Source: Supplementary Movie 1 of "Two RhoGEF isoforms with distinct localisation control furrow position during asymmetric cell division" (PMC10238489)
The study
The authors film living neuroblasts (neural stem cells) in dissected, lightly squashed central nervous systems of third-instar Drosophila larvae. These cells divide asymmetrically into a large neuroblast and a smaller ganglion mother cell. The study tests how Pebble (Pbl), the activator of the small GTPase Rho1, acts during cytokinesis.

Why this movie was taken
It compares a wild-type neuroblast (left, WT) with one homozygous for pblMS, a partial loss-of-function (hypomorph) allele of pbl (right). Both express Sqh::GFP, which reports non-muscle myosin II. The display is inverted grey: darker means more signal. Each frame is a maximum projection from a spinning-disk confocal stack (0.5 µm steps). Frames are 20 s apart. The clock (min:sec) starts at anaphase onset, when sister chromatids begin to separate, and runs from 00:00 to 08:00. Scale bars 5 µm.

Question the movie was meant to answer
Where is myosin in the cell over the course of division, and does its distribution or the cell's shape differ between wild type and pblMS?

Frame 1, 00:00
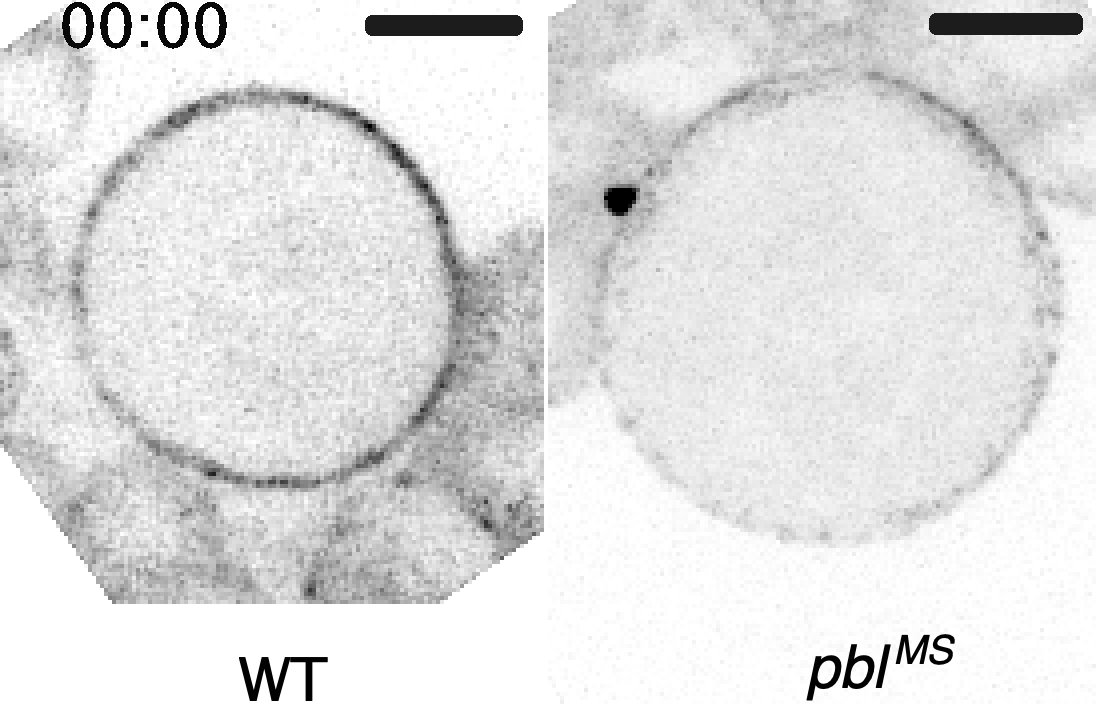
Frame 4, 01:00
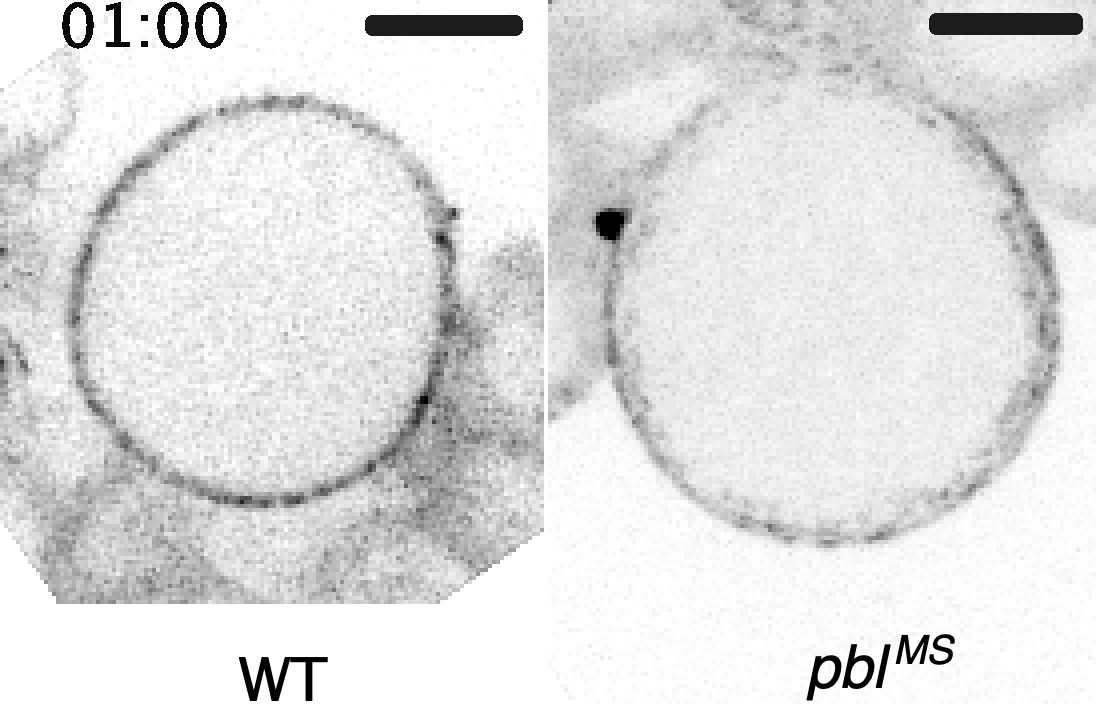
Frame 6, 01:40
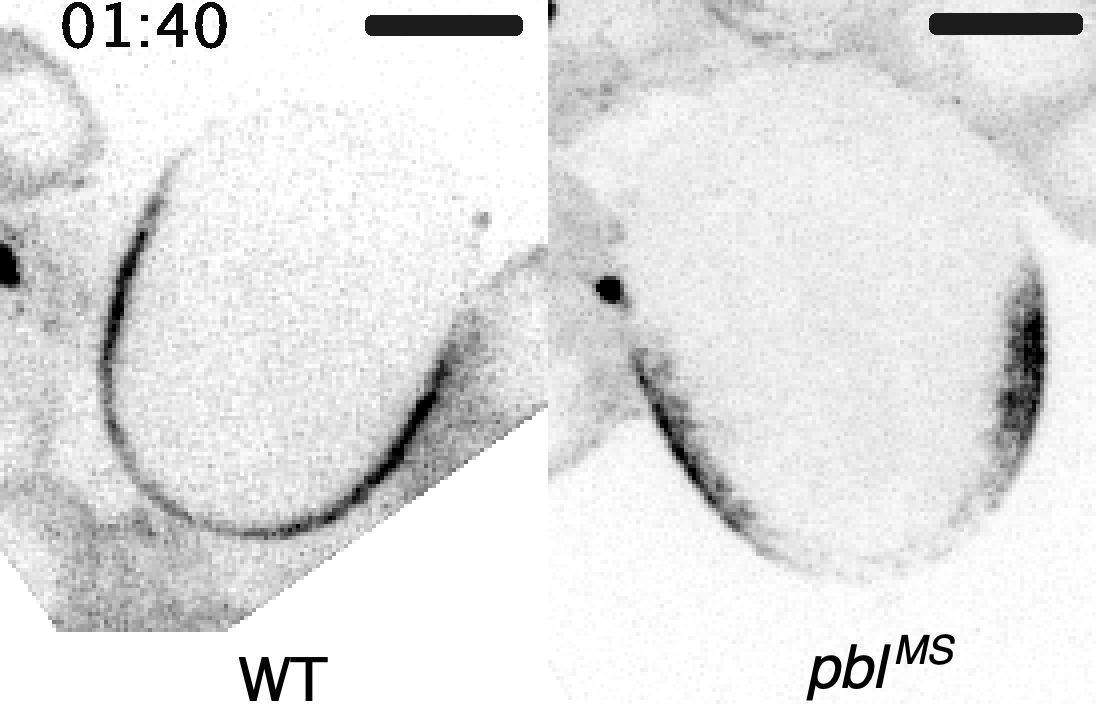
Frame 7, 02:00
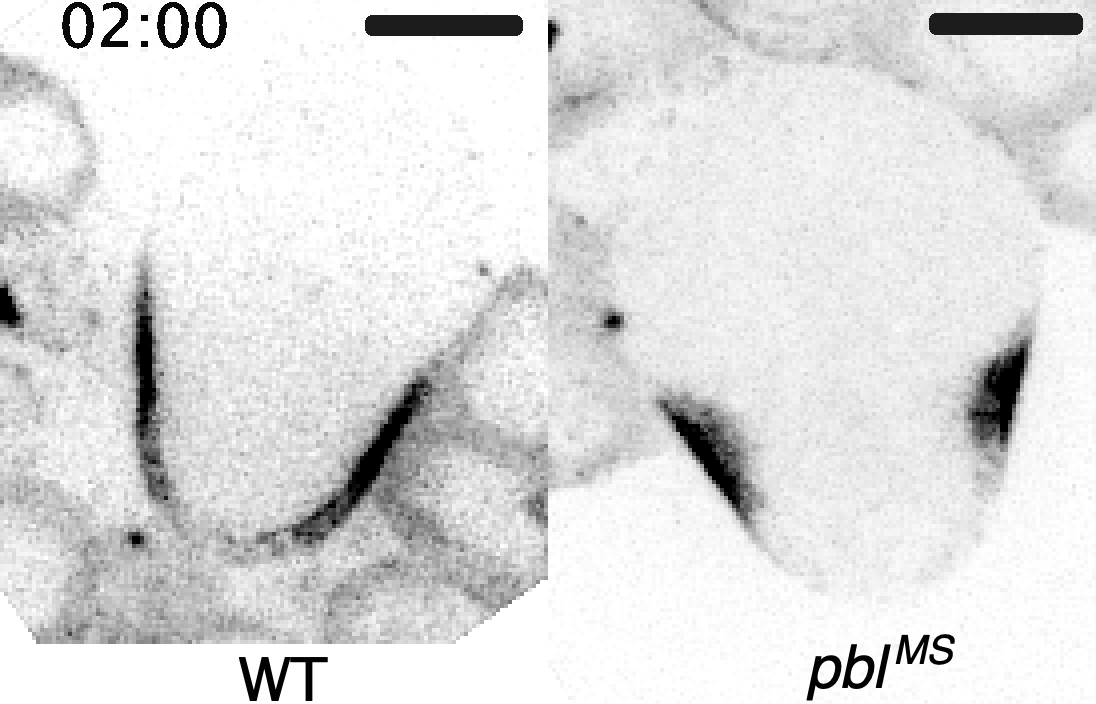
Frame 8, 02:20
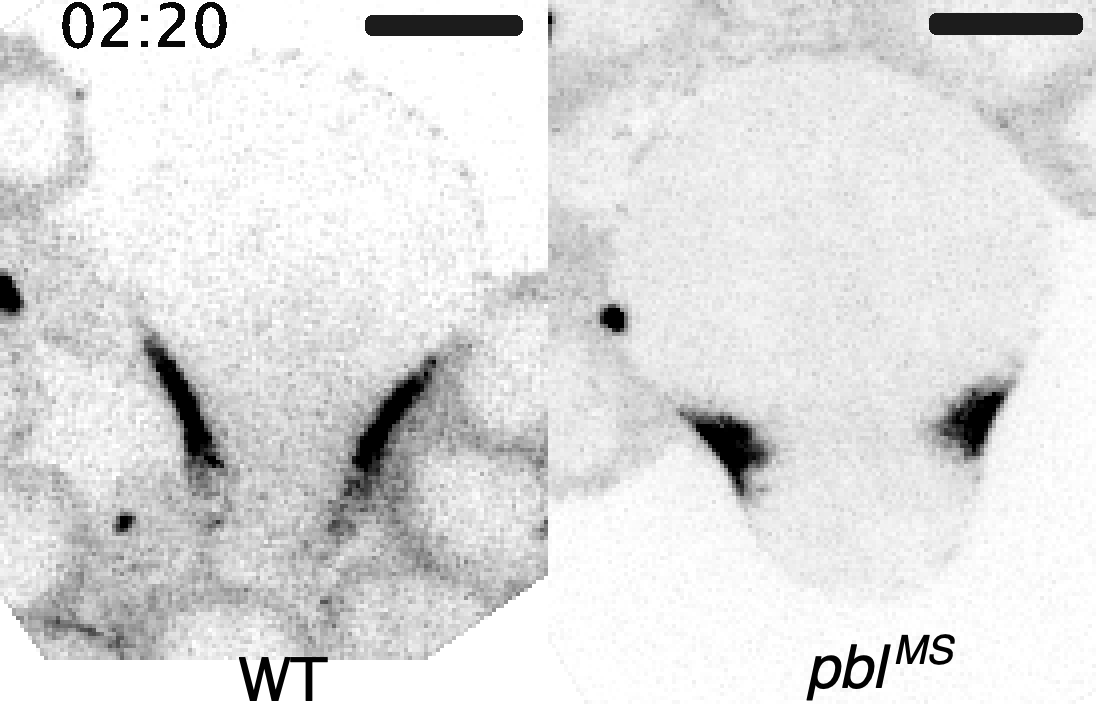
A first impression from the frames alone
The new daughter ends up beside an older midbody-like spot: the angle between spot and neck shrinks from over 100 degrees to about 40. Seen: at anaphase onset the spot lies well above the equator, roughly 115 degrees around the cell from the future bud. It travels along the surface toward the furrow until about 05:00. The neck and bud then shift toward it as the myosin cord shortens, leaving roughly 40 degrees by 08:00. From about 04:20 the spot sits where the neuroblast touches a pale rounded cell, much as the new midbody-like mass sits between neuroblast and bud. Established: work on larval neuroblasts indicates that the last-born daughter contributes to orienting the next division, so successive daughters are normally born near one another. Inference: the spot may be the previous division's midbody or an unsevered bridge. This neuroblast, which divided away from it, may be gathering its daughters by a late surface movement. Squash-induced rotation is the main alternative. Angles are estimated by eye from projections.

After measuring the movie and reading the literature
New daughter cell slides toward an old-looking spot
In one of one dividing fly neural stem cells that could be tested, lacking one form of the Rho activator Pebble, a persistent myosin spot and the neck of the newborn daughter come together, first because the spot moves and then because the neck slides about 40 degrees around the mother; why is untested.

First, what is missing. No cut of the strand, no midbody, lineage or membrane marker and no second cell is available, and the one test of the pulling idea that these pixels allow came out against it. So only the movement is claimed, in 1 of 1 testable cell.

A dividing neuroblast pinches off a small daughter and leaves a bright myosin dot, the midbody, at the closed neck. In this pblMS cell a similar dot is already on the surface at anaphase onset. The first reader saw the new daughter end up close to it and proposed that the cell gathers its daughters.

The approach is real: about 120 degrees at 00:00 (relative to where the neck will form), 75 at 04:00, 40 at 08:00; from 04:00 the distance falls from 8.6 to 4.2 µm. It is two movements. Until about 05:00 only the dot moves, 60 degrees, together with the grey cell beside it, so it probably rides with a neighbour. From 05:00 the neck moves 40 degrees and the bud 25, while the dot shifts 16 the same way. A dot in nearby tissue stays put, which argues against image drift.

A myosin strand joins dot and neck as the neck moves. Does it pull? Against: myosin is brighter on the far side of the neck until 06:40, neck speed does not depend on which side is brighter, and the strand fades as the neck moves most. My earlier sign of graded convergence is withdrawn because its measuring window followed the neck. For: dot and neck halve their distance, so the cell is not simply turning.

Necks elsewhere also drift: 18 degrees in wild type, 20 in Pbl-A+B, 14 in Pbl-A, 7-12 in the RNAi control, one cell each. The Pbl-A cell, which also lacks Pbl-B, shows no strand.

At 120 degrees from the division axis, the dot is badly placed to be the last-born daughter's interface, since divisions normally follow that daughter (PMC6138640). That paper already describes newborn daughters moving from their birthplace. What is left as new is one displacement within minutes, beside a strand.

The source paper prints the cell to 05:40 in Fig. 1a. Fig. 1g shows a similar strand, possibly in the same cell; I found no comment in the passages read.

Judgement: observation confirmed; cause undecided between one-sided ring myosin (0.40) and squash or rolling (0.40); daughter-gathering unlikely (0.08).

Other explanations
(a) Squash, drift or partial rolling of neuroblast and bud, with the strand incidental: about 0.40. For: flattened preparation; other necks drift 14-20 deg; after 07:20 spot and neck turn together; points (i)-(v) above. Against: spot-neck distance halves, so not rigid rotation alone. A round nucleus cannot report rotation; rolling out of plane could foreshorten the angle.
(b) Active gathering of successive daughters at an older midbody: about 0.08. For: the neck heads toward the spot and stops about 4 µm away; the spot lies at a cell contact. Against: no midbody or lineage marker; the spot is 120 deg from the division axis at anaphase onset, whereas published neuroblasts tend to divide toward the last-born daughter; about 55 of 80 deg of approach occurs before the neck moves; the other Pbl-B-lacking cell shows neither spot nor strand.
(c) Registration or display artefact: about 0.03. Within-frame distances do not depend on registration; spot tracked in all 25 frames.
Remaining probability: causes not considered.

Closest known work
Nearest: PMC6138640 (Loyer and Januschke 2018, opened by passages). Neuroblast division follows the last-born daughter; last-born daughters sometimes move from their birthplace without rotation of the cluster, and the authors could not say whether this is physiological or induced; the previous midbody went to the daughter in 34/51 cycles and was internalised in 17/51. Same: displaced newborn daughter, midbody at the interface. Differs: whole brains, over a cell cycle. Left as new: in one pblMS cell, displacement within minutes of closure, toward a midbody-like spot, beside a myosin strand.
PMC5569077 (2017, same group, opened by passages): myosin efflux needs Pbl; cortical myosin persists longer with trailing chromatids; no sideways neck travel in the passages read.
PMC7760350 (opened by passages): ascidian second polar body forms at the first's midbody remnant and tethers it; site set before emission rather than after.
PMC5680339, PMC8174105 (abstracts only, not opened): basally directed myosin flow and membrane movements in dividing neuroblasts.

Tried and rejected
Rigid rotation of the whole surface: rejected for 04:20-07:20, because spot-neck distance halves. Registration drift: rejected; the upper reference stays at 219-223 deg. Graded convergence (spot 16, neck 40, far-side myosin 49 deg): withdrawn as evidence, because my far-side window in a check was set 7-50 deg from the neck and so had to follow it. Unwindowed blobs in a check also approach the neck (about 75 px away at 05:00, 27 px at 08:00), but they are fading, so material movement is not shown. Strand strength versus neck speed, compared from a check values: no relation, against the pulling idea. Nucleus as rotation marker: not usable. First outline fit gave no output. RacGAP50C RNAi neck too noisy. Fig. 1g as an independent repeat: undecided; structures look about 0.8-0.95 of the movie cell's size against the printed bar, by eye.

